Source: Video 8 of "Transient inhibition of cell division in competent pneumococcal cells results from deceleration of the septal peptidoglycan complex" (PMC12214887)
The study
The authors ask how cell division is delayed in Streptococcus pneumoniae during competence, a temporary state in which cells take up DNA. They film fluorescently tagged division and cell-wall synthesis proteins in live cells, with or without competence induction.

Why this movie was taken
It documents DivIB, a membrane protein of the division machinery, in cells grown to early exponential phase; the caption mentions no competence induction. DivIB is fused to mNeonGreen and expressed from its native locus (strain R4869), so grey-level brightness reports tagged DivIB. Cell outlines are not shown. Left: time sequence with clock. Middle: average projection of the whole sequence (still image). Right: kymograph of the particle marked by the arrowhead, with time running downwards; a small moving cursor marks the current time. One frame every 3 s, 0 to 237 s. Scale bar 1 µm. Imaging was probably TIRF at 37 °C with cells lying flat; the caption does not state this.

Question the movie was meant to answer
How does the tagged DivIB signal behave over time at the site of cell division, and does its position change?

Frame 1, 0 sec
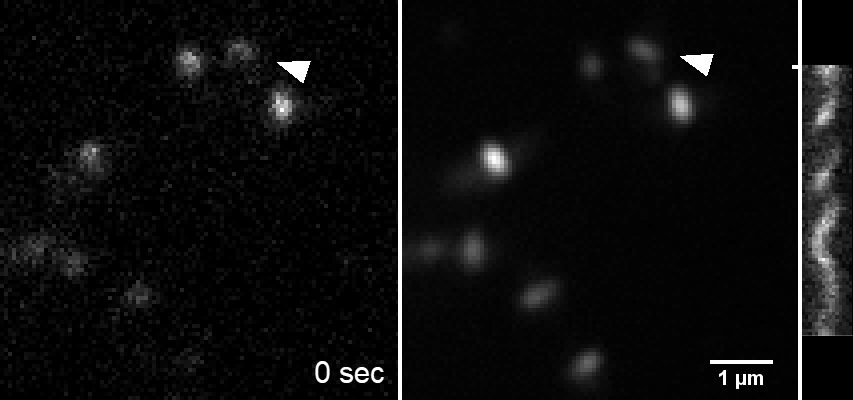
Streptococcus pneumoniae is an oval coccus that divides at midcell, where an FtsZ ring organises the proteins that build the septum. DivIB spans the membrane once, with most of its mass outside the cell, and in bacteria generally it works with DivIC and FtsL to support the septal synthases. In pneumococcus those are FtsW, which polymerises glycan strands, and PBP2x, which crosslinks them. Earlier work showed that this pair travels around the septum, driven by wall synthesis rather than by FtsZ treadmilling (PMC6386697). The movie asks whether DivIB stays put at the division site or moves along it, presumably as a baseline for competent cells.

At 0 s, mNeonGreen-DivIB is concentrated in a few separate patches, roughly half a micrometre across, that differ in brightness. They are probably division sites in different cells, although without outlines I cannot assign them. The patch the arrowhead appears to mark is a faint arc, possibly part of a septal ring. It lies between a bright neighbour and, on its opposite side, a patch that is bright now but dim in the whole-sequence average, so DivIB there must not keep this level. One frame cannot show motion, but the completed kymograph already has slanted and bending tracks, which suggests that DivIB at the marked site changes position.

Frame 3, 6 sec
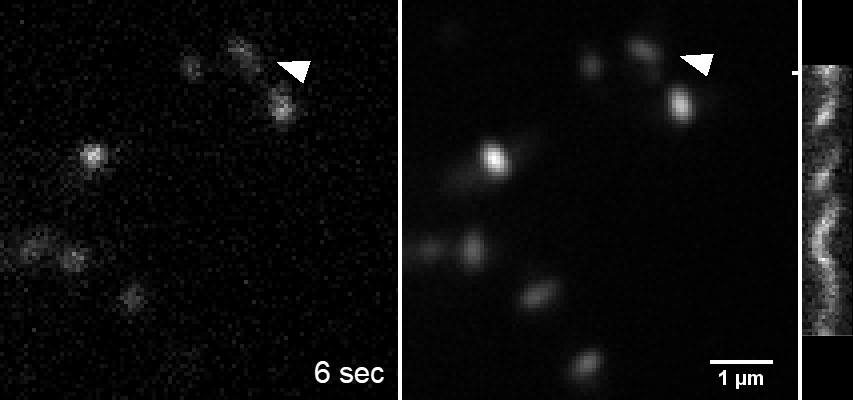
DivIB appears to be redistributing around division sites rather than simply leaving them. At the marked site, mNeonGreen-DivIB forms a compact arc until 3 s, then by 6 s a fainter band roughly half a micrometre long, leaning toward the bright neighbouring site. The band lies some 25–30° off the long axis of the septal signal in the average and follows a weak streak between the two sites, so part of this DivIB is probably in membrane beside the septum. The change occupies a single 3 s step, so an extension of about 0.3 µm would need some 100 nm/s, far faster than the roughly 20 nm/s reported for FtsW and PBP2x (PMC6386697). Freely diffusing DivIB or newly visible molecules fit better than synthase-driven travel.

At the patch on the opposite side from that neighbour, DivIB signal falls over both steps, fitting its low average. If imaging is TIRF, complexes could be moving around the ring out of the illuminated layer; bleaching or dissociation would look similar. Changes elsewhere are close to frame-to-frame flicker.

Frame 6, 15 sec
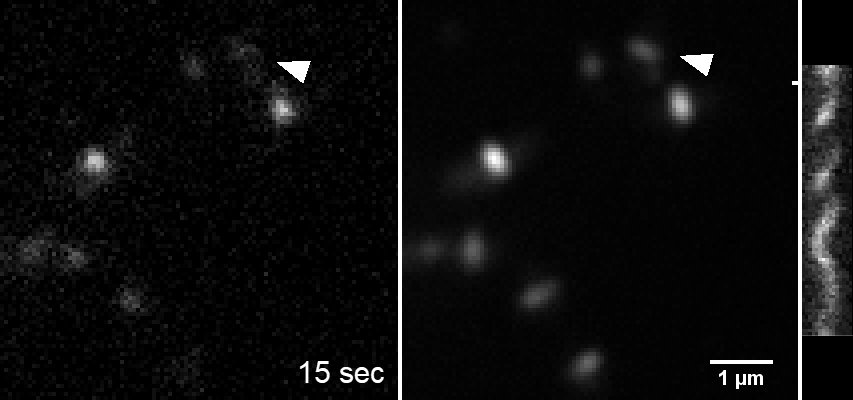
DivIB complexes at the brightest site are probably travelling along the septum. Their focus advances in one direction at each step from 6 to 15 s, covering about 0.1 µm along the long axis of this site, near 11 nm/s. That is the order reported for the synthases, but still under two camera pixels, so small cell movement is not excluded. Weak DivIB signal flanks this focus at 15 s, as in the average, perhaps from membrane outside the septum.

DivIB remains at the marked site, but the amount visible drops. The band seen at 6 s shrinks back toward its far end by 9 s, weakens at 12 s, and is a faint, broken signal by 15 s, partly on the septum and partly on the weak streak beside it. Its extension did not persist, which suits a passing membrane population better than directed travel. Complexes rotating around the septum to the unlit side would fit the loss, as would dissociation or noise. The kymograph is also dim here, before a slanted track begins later, so bleaching alone is unlikely.

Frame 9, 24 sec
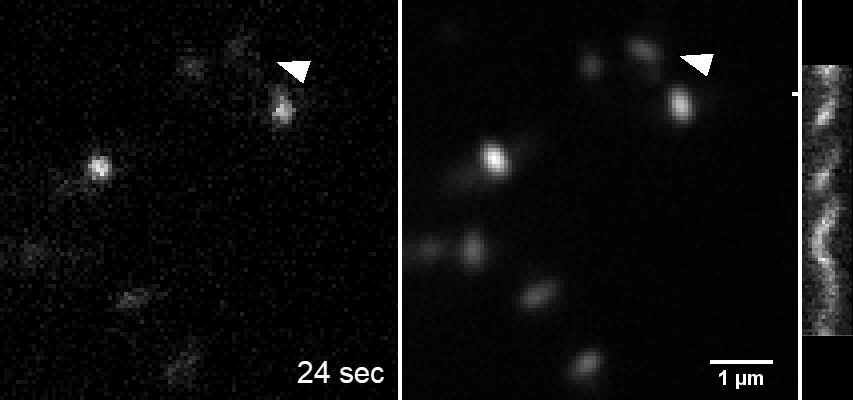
DivIB at the brightest site continues to move along the division site. Its focus advances in the same direction at each step from 15 to 24 s, covering about 0.11 µm at roughly 12 nm/s, so the run that was under way by 6 s has now carried it about 0.2 µm at a steady speed. The path follows the long axis of this site in the average, across the fainter flanking signal that probably marks membrane along the cell's length. That geometry fits DivIB complexes travelling around the septum with FtsW and PBP2x, at a speed of the same order as reported for that pair. The dimmed site beside the marked one stays in place meanwhile, so whole-field drift is unlikely, although movement of this one cell remains possible.

Elsewhere DivIB occupancy changes independently: one dim focus below the brightest site vanishes by 18 s and stays absent, while the lowest site gains signal by 24 s. The lost focus lies at a site still visible in the average, so DivIB probably returns there. DivIB at the marked site remains faint, with no trackable focus yet.

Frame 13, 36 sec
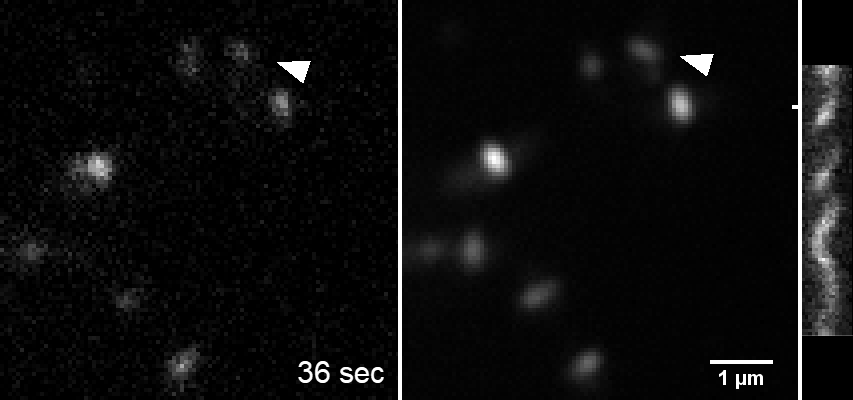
DivIB at the brightest site completes a traverse of its septum. The focus reaches the end of the septal axis at about 27 s, having moved roughly 0.27 µm since the start at 11 nm/s, and holds there to 33 s before slipping back slightly by 36 s. A halt at the edge suits complexes that have run the visible width of the ring, or stopped. A faint DivIB patch appears about 0.7 µm away along the flanking signal at 33 s, and a shoulder adjoins the focus at 36 s. This could be DivIB diffusing in the membrane toward the septum, but two frames cannot establish that.

DivIB is reappearing at the marked site: by 30 to 36 s it forms a small focus toward the far end of the septal axis, just as the kymograph's first well-defined slanted track begins. The signal was low, then returned, so bleaching cannot explain its earlier loss. Complexes rotating back into the illuminated side or fresh recruitment could.

At the site on the opposite side from the marked site's bright neighbour, DivIB regains signal too, spreading from 30 s into a band about 0.5 µm long, probably as more of its septum becomes occupied.

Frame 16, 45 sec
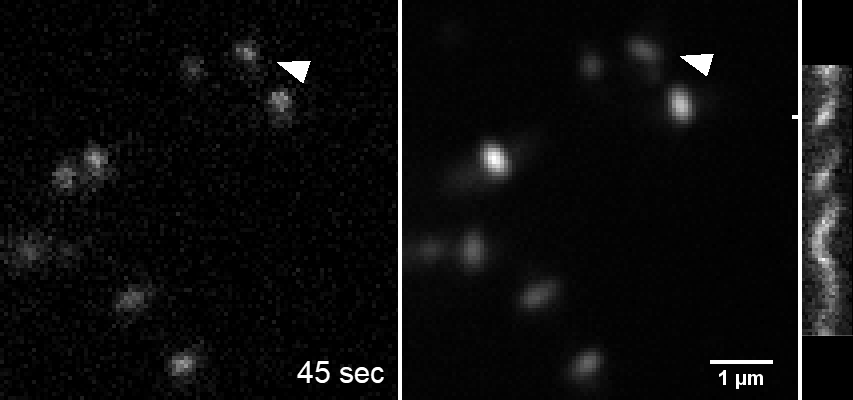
DivIB at the marked site now behaves like a complex travelling along the septum. Its focus brightens and advances about 0.1 µm from the far end of the septal axis between 36 and 45 s, roughly 11 nm/s, as the cursor follows the slanted kymograph track. That is within the spread reported for PBP2x (21.9 ± 12.8 nm/s, PMC6386697), so DivIB is probably moving with the active synthases; in Staphylococcus aureus DivIB moves around the division site at the speed of FtsW and its partner PBP1 (PMC10994846). With the run at the brightest site, this makes two sites with similar directed motion.

At the brightest site, the shoulder of DivIB has gone by 39 s, and a separate focus stands about 0.5 µm away at 42 and 45 s, on the flanking signal. The septal focus dims and, between 42 and 45 s, its peak lies about 0.1 µm back from the end of its run. That shift is too abrupt for slow travel, so a second population on the septum probably became dominant. My suggestion of diffusion toward the septum now looks weaker: DivIB may be leaving, or a cluster may be wandering in the membrane outside the septum.

The band opposite the marked site's bright neighbour shrinks to a small focus, while the dim site above the lowest one gains signal, so occupancy still changes independently.

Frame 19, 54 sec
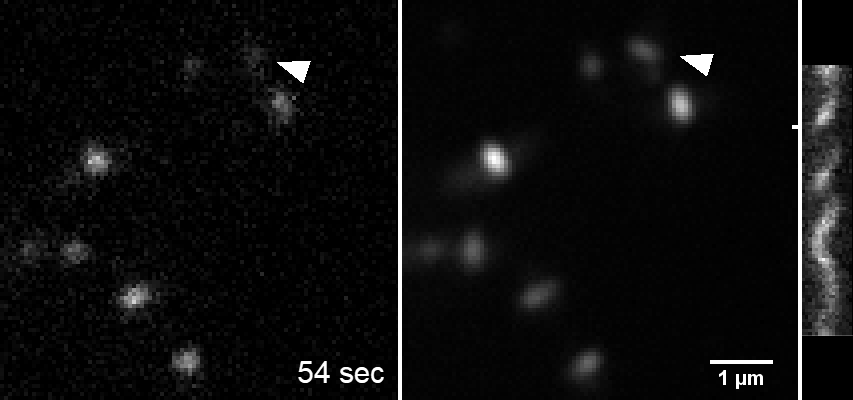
DivIB may be reaching septa by diffusing through the membrane and then being captured. At the brightest site, the separate focus blurs at 48 s, closes from about 0.5 to 0.35 µm from the septal focus by 51 s, and is no longer distinct at 54 s, when the septal focus is brighter. My suggestion that DivIB was leaving now looks less likely than arrival, although a fading cluster could look similar.

The dim site below shows a comparable sequence. A diffuse DivIB patch spreads toward it by 51 s, then a compact focus appears there at 54 s as the patch weakens. This is the return I expected after the loss at 18 s, but the patch could belong to another cell.

At the marked site, DivIB advances up to another 0.1 µm while fading, and its first kymograph track ends. The complex has probably rotated out of the illuminated layer or dissociated.

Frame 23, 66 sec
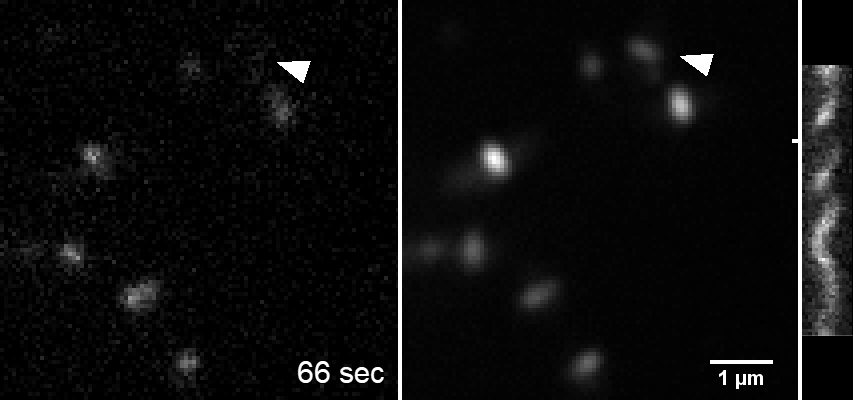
DivIB at the marked site finishes its first pass. The fading focus is still detectable at 57 s near the end closest to the bright neighbour, having covered about 0.3 µm since 30 s at roughly 11 nm/s, and by 63 s almost nothing is visible. Loss at the end of a steady run fits rotation out of the illuminated layer better than random dissociation.

At the brightest site, DivIB appears about 0.4 µm from the focus on the opposite flank at 57 s, is gone by 60 s, then shows faintly on the first flank at 63 s. Such brief visits fit diffusion, but the septal focus does not brighten lastingly, so the capture I proposed there at 54 s is not supported. That focus shifts about 0.1 µm further back along the septal axis by 66 s. It now lies about 0.2 µm from where its outward run ended at 33 s, an average near 7 nm/s, although the jump at 45 s means this need not be one complex reversing.

The dim site's focus persists, making stable retention more plausible there as its neighbouring patch fades. In the site below, DivIB spreads from a compact focus into a two-lobed band, probably as complexes occupy more of the septum.

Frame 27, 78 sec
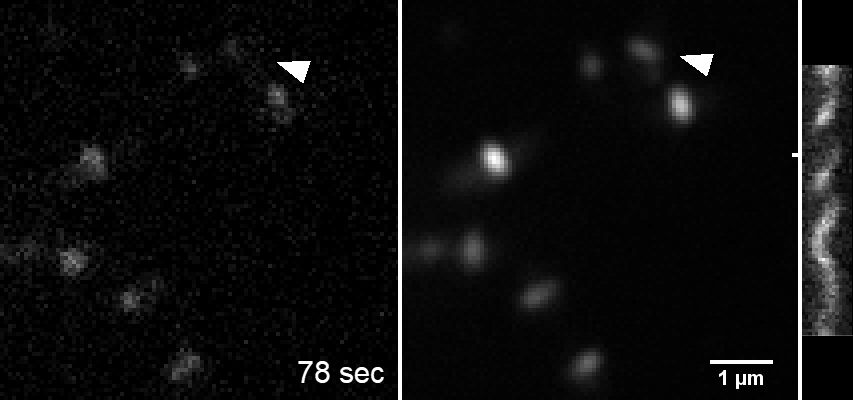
DivIB is beginning another pass at the marked site. After roughly 15 s with almost nothing visible, a faint focus returns at 75 and 78 s near the far end of the septal axis, where the first track began, as the cursor reaches the second slanted kymograph track. Renewed appearance at the same end suits complexes rotating into the illuminated side of the ring, although fresh recruitment there remains possible.

DivIB at the dim site nearly disappears at 69 to 72 s, then forms a compact focus by 78 s about 0.1 µm along the septal axis from its earlier position, so the stable retention I suggested at 66 s does not hold. The return excludes simple bleaching, and the new position suggests a different complex.

At the bright neighbour of the marked site, the DivIB peak shifts up to 0.15 µm along the septal axis, mostly after 72 s, but a weaker signal stays behind, so redistribution is as likely as travel. A diffuse patch flanks it only at 75 s, and one appears beside the brightest site at 72 s, consistent with fast membrane diffusion. DivIB also fades from one lobe of the two-lobed band.

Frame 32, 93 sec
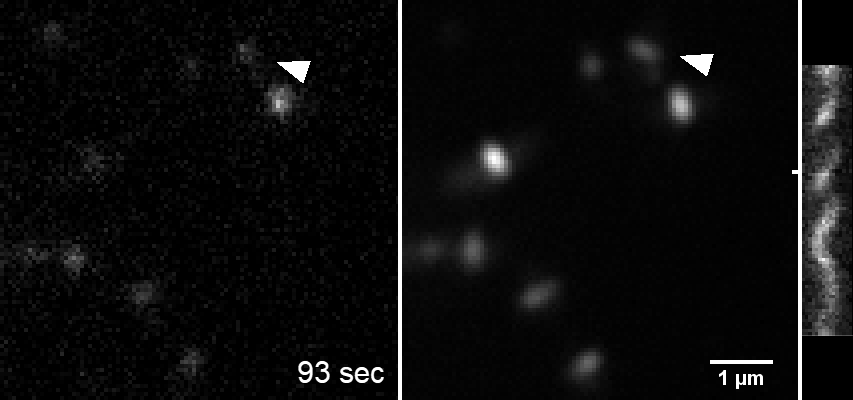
DivIB at the marked site makes the second pass that began in my last note. Its focus stays faint but advances about 0.2 to 0.25 µm along the septal axis toward the neighbouring site, mostly after 84 s, as the cursor follows the second slanted kymograph track. About 15 nm/s, in the same direction as the first run, fits complexes moving with the reported FtsW–PBP2x pair better than random wandering.

The formerly two-lobed site shows a similar run: its DivIB focus shifts about 0.2 µm along the septal axis by 93 s. Comparable speeds on differently oriented axes make whole-field drift an unlikely explanation.

At the brightest site, DivIB instead fades steadily after 81 s, leaving a diffuse trace by 93 s. Complexes may have rotated out of the illuminated layer or dissociated; bleaching cannot be excluded there yet. Beside the marked site, DivIB condenses from an elongated patch into a brighter focus, so its occupancy still changes independently.

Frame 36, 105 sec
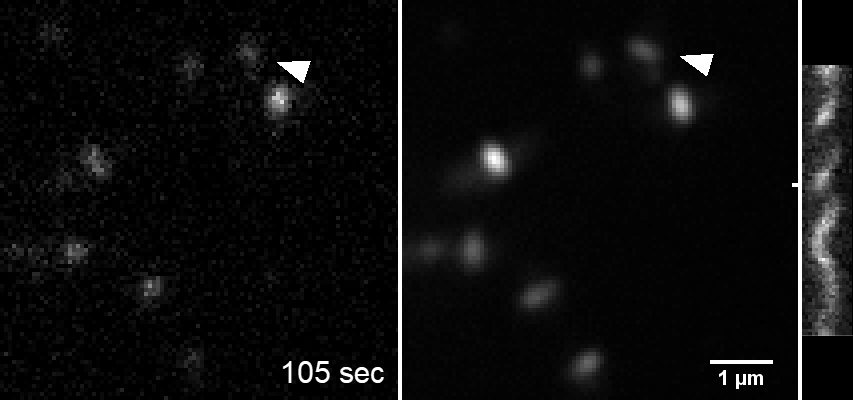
DivIB at the brightest site is probably replenished from the membrane pool rather than only by complexes rotating into view. The diffuse trace from my last note loses its focus by 99 s, leaving a faint streak along the flanking membrane. By 102 s a band about 0.6 µm long lies along the septal axis, and it brightens by 105 s. Travel at 15 nm/s would cover only about 0.05 µm in one step, so rotation cannot fill the band that fast; capture of diffusing DivIB fits better. The return also rules out bleaching as the whole cause of the earlier fade.

DivIB at the formerly two-lobed site completes its run. Apart from a brief spread into a band at 99 s, the focus keeps advancing to the end of the septal axis, about 0.4 µm since 78 s at roughly 14 nm/s, so slow travel is now the best explanation.

DivIB at the dim site begins to move as well, about 0.1 µm along its axis between 93 and 105 s. It is missing only at 96 s and reappears close to the same path, so blinking is likelier than rotation for that gap. At the marked site, DivIB persists but advances little, so the second run slows or pauses.

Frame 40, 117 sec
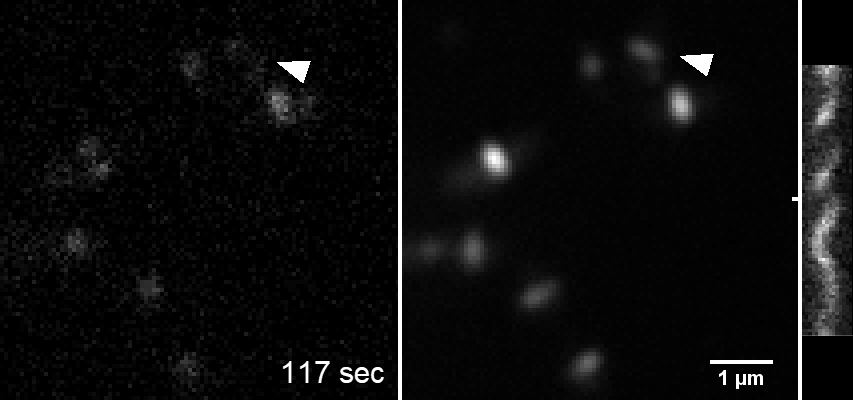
DivIB newly recruited at the brightest site is probably resolving into two septum-bound populations. The band there persists to 108 s, then separates into two weak mNeonGreen-DivIB foci on the septal axis, about 0.2 µm apart at 111 s and 0.4 µm apart at 114 and 117 s. FtsW–PBP2x complexes are known to run both ways, but most of this separation happens in one 3 s step, faster than reported synthase travel. Loss of DivIB between two fixed patches would look similar, especially as the total signal falls.

DivIB at the dim site keeps travelling along its septal axis, another 0.13 µm or so, making about 0.25 µm since 93 s at roughly 10 nm/s. At the formerly two-lobed site, DivIB holds at the end of its run without moving.

DivIB at the marked site ends its second pass: the focus fades after 108 s, having covered about 0.3 µm, and is nearly gone by 114 s. A trace at the far end of the axis at 117 s, as the cursor nears the third kymograph track, may start another pass. Its bright neighbour spreads from a compact focus into a dimmer band, with a diffuse flanking patch at 117 s, as at 75 s, consistent with the mobile membrane pool.

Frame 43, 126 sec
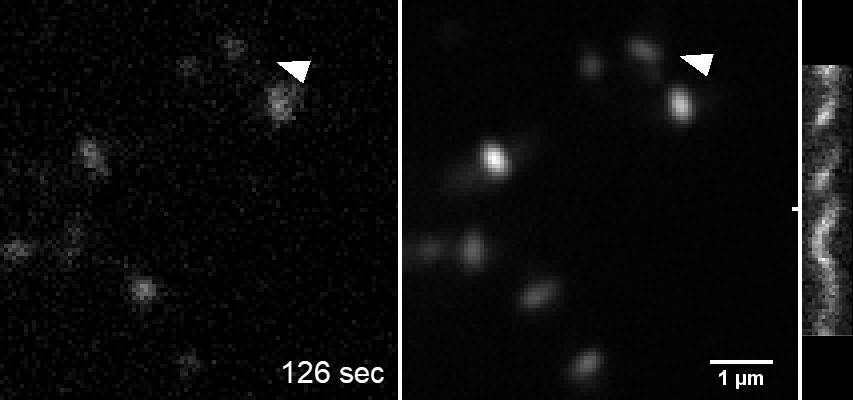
DivIB is starting a third pass at the marked site. The trace of my last note becomes a distinct focus by 123 to 126 s, again at the far end of the septal axis, as the cursor reaches the third kymograph track. Three appearances at this end suit complexes rotating into the illuminated side, although repeated recruitment there remains possible.

DivIB at the formerly two-lobed site turns back. After its halt at the end of the septal axis, the focus moves about 0.1 µm toward where its run began, without a gap in signal. A complex that changed direction, or a second one moving the other way, would look like this.

At the brightest site, the two DivIB foci stay about 0.4 µm apart at 120 s and then give way to one continuous band along the septal axis by 123 s. My suggestion of two populations running apart is therefore weakened; septal occupancy probably fluctuated. A diffuse patch flanks this site until 123 s, then is nearly gone, but the septum does not clearly gain from it.

DivIB at the dim site fades near the end of its run after 120 s, leaving a faint streak, while a focus forms about 0.9 µm away. Release and recapture through the membrane could link them, but without outlines they may belong to different cells.

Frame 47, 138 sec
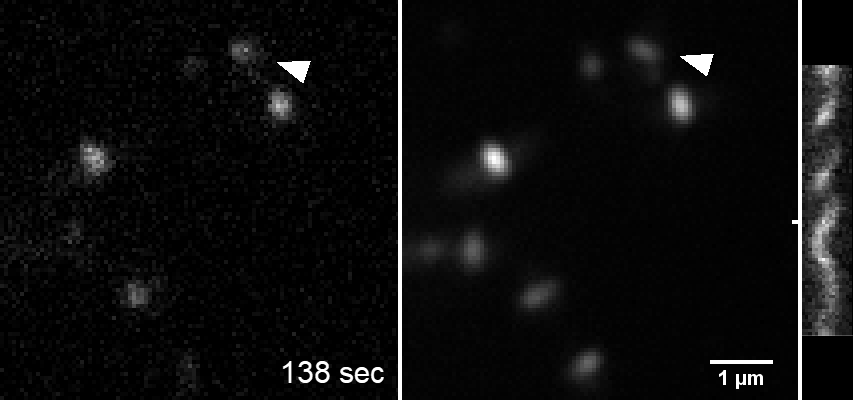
DivIB at the marked site makes a third pass in the same direction as the first two. Its focus advances about 0.15 µm from the far end of the septal axis by 138 s, roughly 13 nm/s, while the cursor follows the third slanted kymograph track. Three runs at similar speed and direction strengthen the case for complexes travelling with FtsW–PBP2x, although they do not show whether the same molecules return.

DivIB at the formerly two-lobed site continues its return run: the focus moves a further 0.15 µm or so back along its own axis, mostly after 129 s, leaving weak signal behind from 132 s. It is retracing the path it took outward between 78 and 105 s at a similar speed, so DivIB can run either way along one septum. The opposing shifts at these two sites argue against whole-field drift.

At the brightest site and at the marked site's bright neighbour, DivIB condenses from a band or broad patch into a brighter focus, probably through local redistribution or capture. The focus that formed 0.9 µm from the dim site disperses by 132 s without the dim site gaining, so it was not stable capture.

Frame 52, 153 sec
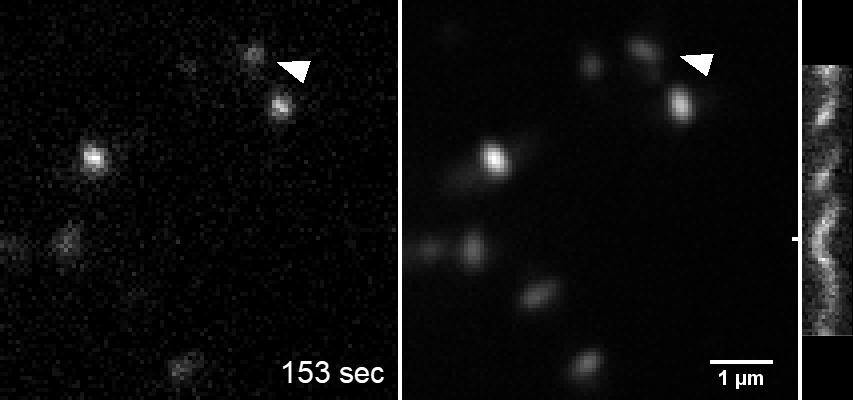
DivIB at the marked site continues its third pass: the focus advances steadily by a further 0.2 µm toward the neighbouring site, at roughly 12–13 nm/s, making more than 0.3 µm since 126 s. The slow, one-directional progress still fits complexes moving with active FtsW–PBP2x. The cursor is now near the bend in the third kymograph track, so this complex may not leave view as in the first two passes.

At the formerly two-lobed site, DivIB carries its return run on while dimming. By 144 s the focus is about 0.3 µm back from its turning point at 117 s, near 12 nm/s, close to where the outward run began. It then breaks into a faint elongated patch at 147 s, shows weakly nearer the other end at 150 s and is essentially gone by 153 s. Rotation at that speed could hardly produce these last changes; dissociation, recapture or blinking is likelier.

DivIB reappears at the lowest site at 150 s and at the dim site at 153 s, each too abruptly for slow travel alone, so membrane capture probably contributes. At the brightest site, DivIB condenses and brightens without advancing, suggesting retention of complexes there.

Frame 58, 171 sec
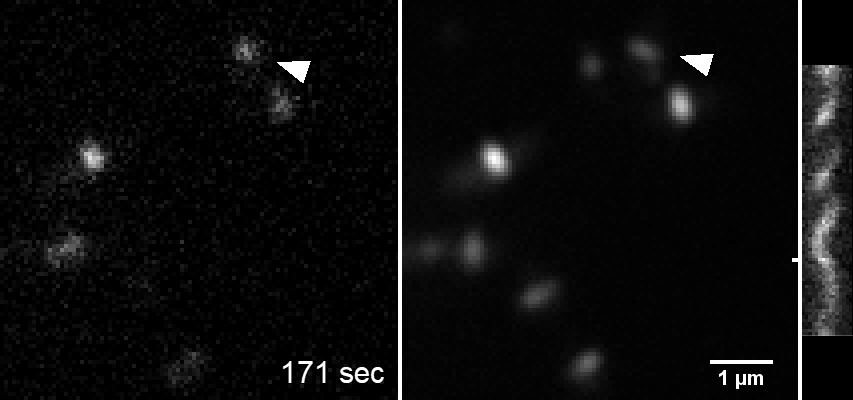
DivIB at the marked site now reverses along the septum. Its focus holds near the end of the third pass until about 162 s, then shifts back about 0.1 µm toward the end where each pass began, at roughly 13 nm/s, as the cursor passes the kymograph bend. As at the formerly two-lobed site after 117 s, similar speed both ways with no gap between suggests that the complex has changed direction. Bidirectional runs are known for FtsW–PBP2x, so DivIB may follow a synthase that switched glycan strands. A second, oppositely moving complex taking over would look similar. So would the same complex rounding the ring's edge, if its far side is lit, although the first two passes vanished instead.

On the opposite side of the marked site from its bright neighbour, DivIB drops to background between 162 and 168 s. That focus had stayed in place since about 45 s while others moved, so a static population, perhaps only a few molecules, has bleached or let go.

At the bright neighbour, DivIB dims from a compact focus into an elongated patch. DivIB at the dim site moves about 0.1 µm back toward the middle of its axis after 159 s. DivIB at the brightest site stays in place, supporting retention there. At the lowest site it is nearly lost by 162–165 s, then returns faintly and diffusely.

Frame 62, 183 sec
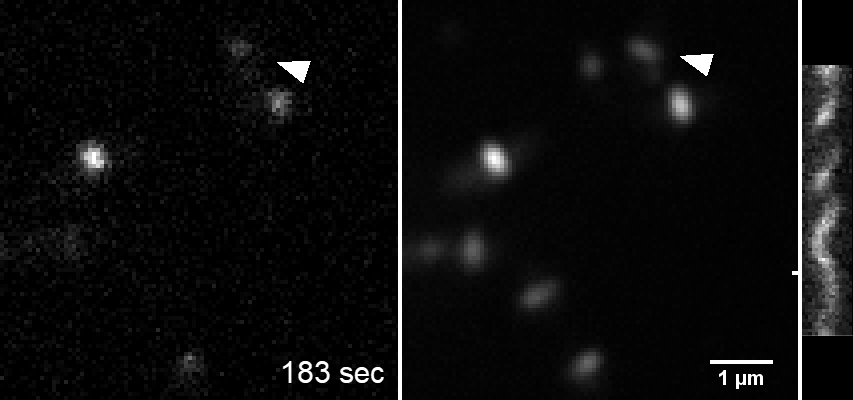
DivIB at the marked site continues its reverse run. Its focus shifts a further 0.1 µm or so toward the end where each pass began, near 11 nm/s, mostly before 180 s, as the cursor follows the track beyond the kymograph bend. A sustained return at synthase-like speed makes a brief positional wobble less likely, but does not separate a true reversal from a second complex or travel around the ring's edge. The focus also dims near that end, perhaps because complexes are leaving the illuminated layer. Faint DivIB now trails along the septal axis.

Beside it, DivIB recovers from its low at 174 s into a compact, brighter focus, so the dispersal in my last note was temporary. DivIB at the dim site condenses by 177 s, with a diffuse streak alongside, then nearly disappears by 183 s. That abrupt loss fits release into the membrane or blinking better than slow rotation. DivIB at the brightest site stays in place and brightens slightly, again suggesting retention there.

